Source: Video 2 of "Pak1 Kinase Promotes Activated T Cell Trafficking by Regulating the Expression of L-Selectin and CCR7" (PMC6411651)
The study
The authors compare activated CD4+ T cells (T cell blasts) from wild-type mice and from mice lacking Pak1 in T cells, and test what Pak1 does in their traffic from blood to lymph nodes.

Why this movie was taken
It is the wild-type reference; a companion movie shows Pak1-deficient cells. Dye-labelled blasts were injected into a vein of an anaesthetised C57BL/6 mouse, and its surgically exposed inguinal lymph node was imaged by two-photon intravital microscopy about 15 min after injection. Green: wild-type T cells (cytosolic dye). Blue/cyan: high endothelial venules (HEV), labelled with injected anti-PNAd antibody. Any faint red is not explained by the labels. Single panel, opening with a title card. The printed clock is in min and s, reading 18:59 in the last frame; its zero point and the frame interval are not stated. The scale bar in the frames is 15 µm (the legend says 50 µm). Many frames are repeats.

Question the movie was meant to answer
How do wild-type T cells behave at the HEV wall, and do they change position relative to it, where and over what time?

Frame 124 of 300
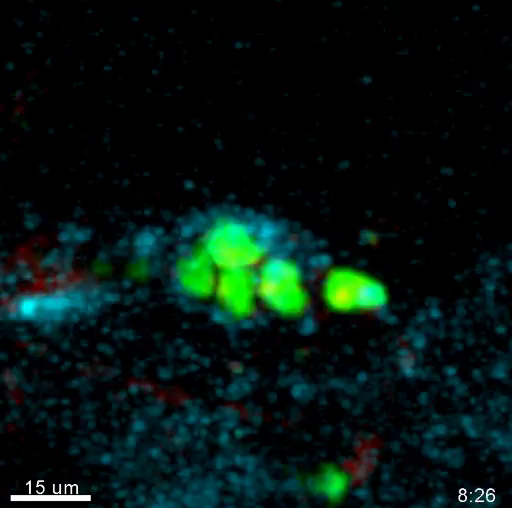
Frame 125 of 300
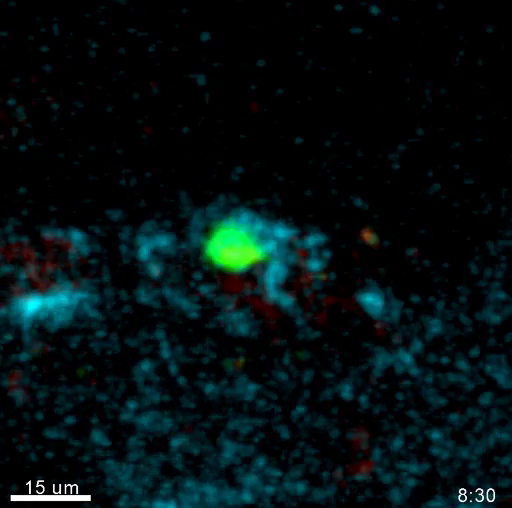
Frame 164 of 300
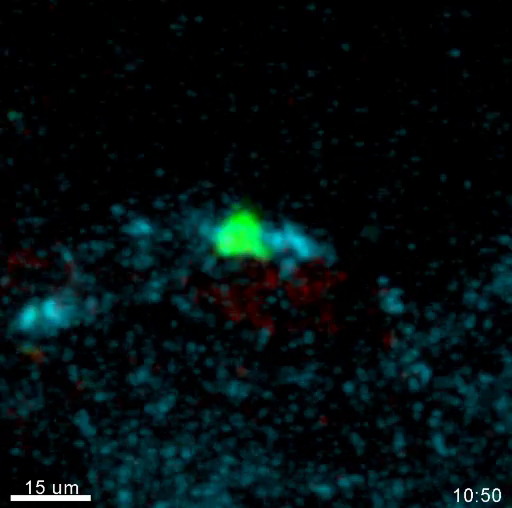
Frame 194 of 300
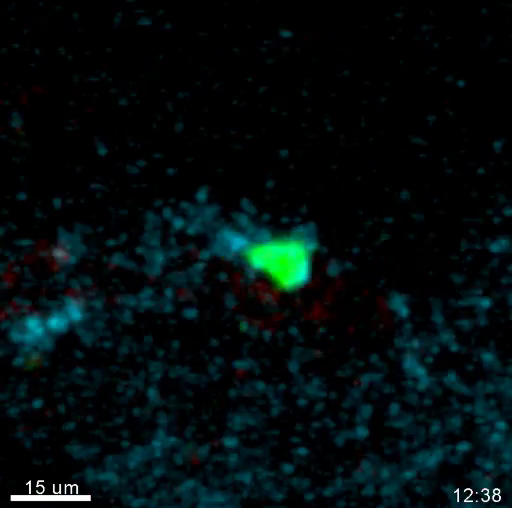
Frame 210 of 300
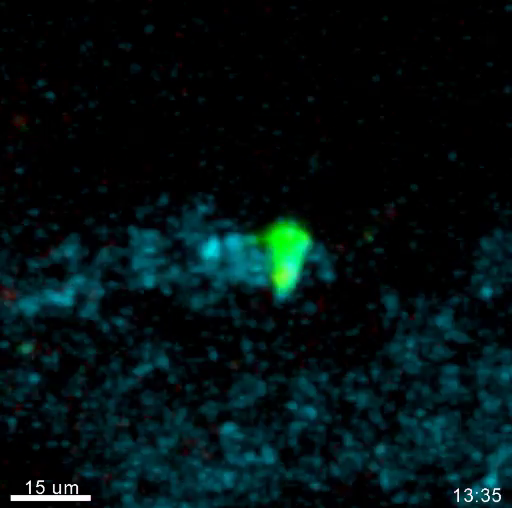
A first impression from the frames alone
The first cell's late path runs through a spot already used by a burst cell, beside a PNAd island present from the start. Seen: a small isolated PNAd spot beyond the arch's end keeps roughly its place from 7:03 onward. At 8:26 a burst cell overlaps this spot and is gone by 8:30. From about 17:11 the first cell's body and then its neck lie beside what looks like the same spot. Inference: if the burst cell was in blood, the first cell may be crawling inside a vessel mouth or along the venule instead of into tissue. Overlap of different depths is the alternative. The notes treated this PNAd as a faint strand at the neck and did not link it to the burst. This bears directly on whether the crossing is real.

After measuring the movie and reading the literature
A T cell leaves, then follows the vessel
A companion movie of the same spot shows the blood dye this movie hides: the vessel continues past the labelled arch, burst cells lay over it for one time point, and one T cell later reached the same spot, more likely along the outside of the vessel than in its blood, though depth was not recorded.

No depth data and no vessel-sheath label exist in these files, so whether the cell is outside the vessel can only be judged from flat projections, and everything about it rests on one cell.

The first reader noticed that an isolated patch of venule label beyond the arch is touched twice: by a burst cell at 8:26 and, minutes later, by the first T cell. The worry was that the "crossing" cell is still in blood. The coincidence is there, with limits. The patch is strong at first (140 against a 95th-percentile haze of 71) and lies under the right burst cell. It then sinks into the haze by 15-16 min and reappears weakly beside the first cell's neck, so its late identity is unproven.

The best evidence is the authors' own Video S1: same field, same clock, plus a blood-vessel dye omitted from S2. The faint red in S2 matches that dye (r=0.84). The dye tapers past the arch, with the patch on its upper edge: the vessel continues. The burst cluster overlies dye far more than random placement would (P=0.011); the right burst cell alone is 95% covered but not significantly so (P=0.05-0.12). A similar one-time-point chain lies along the venule in Video S3. Burst cells in blood are likely.

That the first cell crawls inside the channel is less well supported. Its overlap with the early lumen drops from 93% at 8:11 to 12% at 15:41, and the dye around it is lower than around its neighbour in 35 of 35 comparable time points of this one pair, with near ties late. Against this, it later overlies the old channel by up to 54%, dye at its coming position was up to half the lumen value, a drift of a few pixels changes the overlap greatly, the channel's dye had faded, and the tissue shifted near 13:30-14:20 and 16:40. Creeping along the outer wall is the best reading, at about 65%. A Pak1-deficient cell also moves along the outside of its venule.

Figure 1D draws the wall along the patch, with the cell first inside and then outside; the text passages read do not discuss patch or burst. Crawling along venules after crossing is known (PMC9715433), as is multi-step exit (PMC6581778). What remains is a note on reading this movie: venule label alone understates the vessel. The original z-stack would decide.

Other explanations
1. First cell inside the tapering channel, the reader's reading (about 17%). For: overlap 0.54 at 16:42, dye 0.24-0.51 at the footprint beforehand, burst cell at the same place. Against: overlap 0.12-0.17 at 15:23-15:59 means it would have to leave and re-enter; lower dye around it than round its neighbour (35 of 35).
2. Depth overlap only, cell in parenchyma above or below the vessel (about 18%). Not excluded.
3. Burst as splice or focus artefact (<5%). Against: steady PNAd, presence in S1, similar event in S3. The discs may still be fewer cells caught in several optical slices; untestable here.
4. Late blue patch is noise or another wall patch (about 40%, independent of the above). For: window means lie within the haze. Against: expected place; single frames above the haze.

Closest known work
Nearest: PMC9715433 (opened, passages). T cells in popliteal HEVs cross the endothelium, crawl in the perivascular channel (more than half of T and B cells for 50-350 µm), then exit at hot spots; lumen marked with dextran in part. Same: cell follows the vessel after leaving the lumen. Differs: sheath labelled, z-stacks, not activated CD4 blasts in the inguinal node.
PMC6581778 (opened, passages): lymphocytes take an hour-glass shape while crossing, emerge between endothelium and basement membrane, may need further crossings, and can sit in endothelial pockets. Differs: naive cells, confocal, F-actin.
Left as new: only that in this one movie a burst cell and a later exiting cell overlap one wall patch, a reading note rather than new biology.

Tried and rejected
Absolute dye threshold for inside or outside: rejected because Evans Blue dims across most vessels (upper-left HEV 106 to 52, arch 71 to 21); normalised to contemporaneous lumen. Red inside green cells as lumen marker: rejected, the brightest cells carry their own red. Tracking the spot by brightest pixel: fails after about 11:50; window means used. Dye coverage as proof that the right burst cell was in blood: weakened by its own placement test, P=0.05-0.12. My earlier statement that no burst was seen in S3 was wrong: a finer search found one at 7:21.

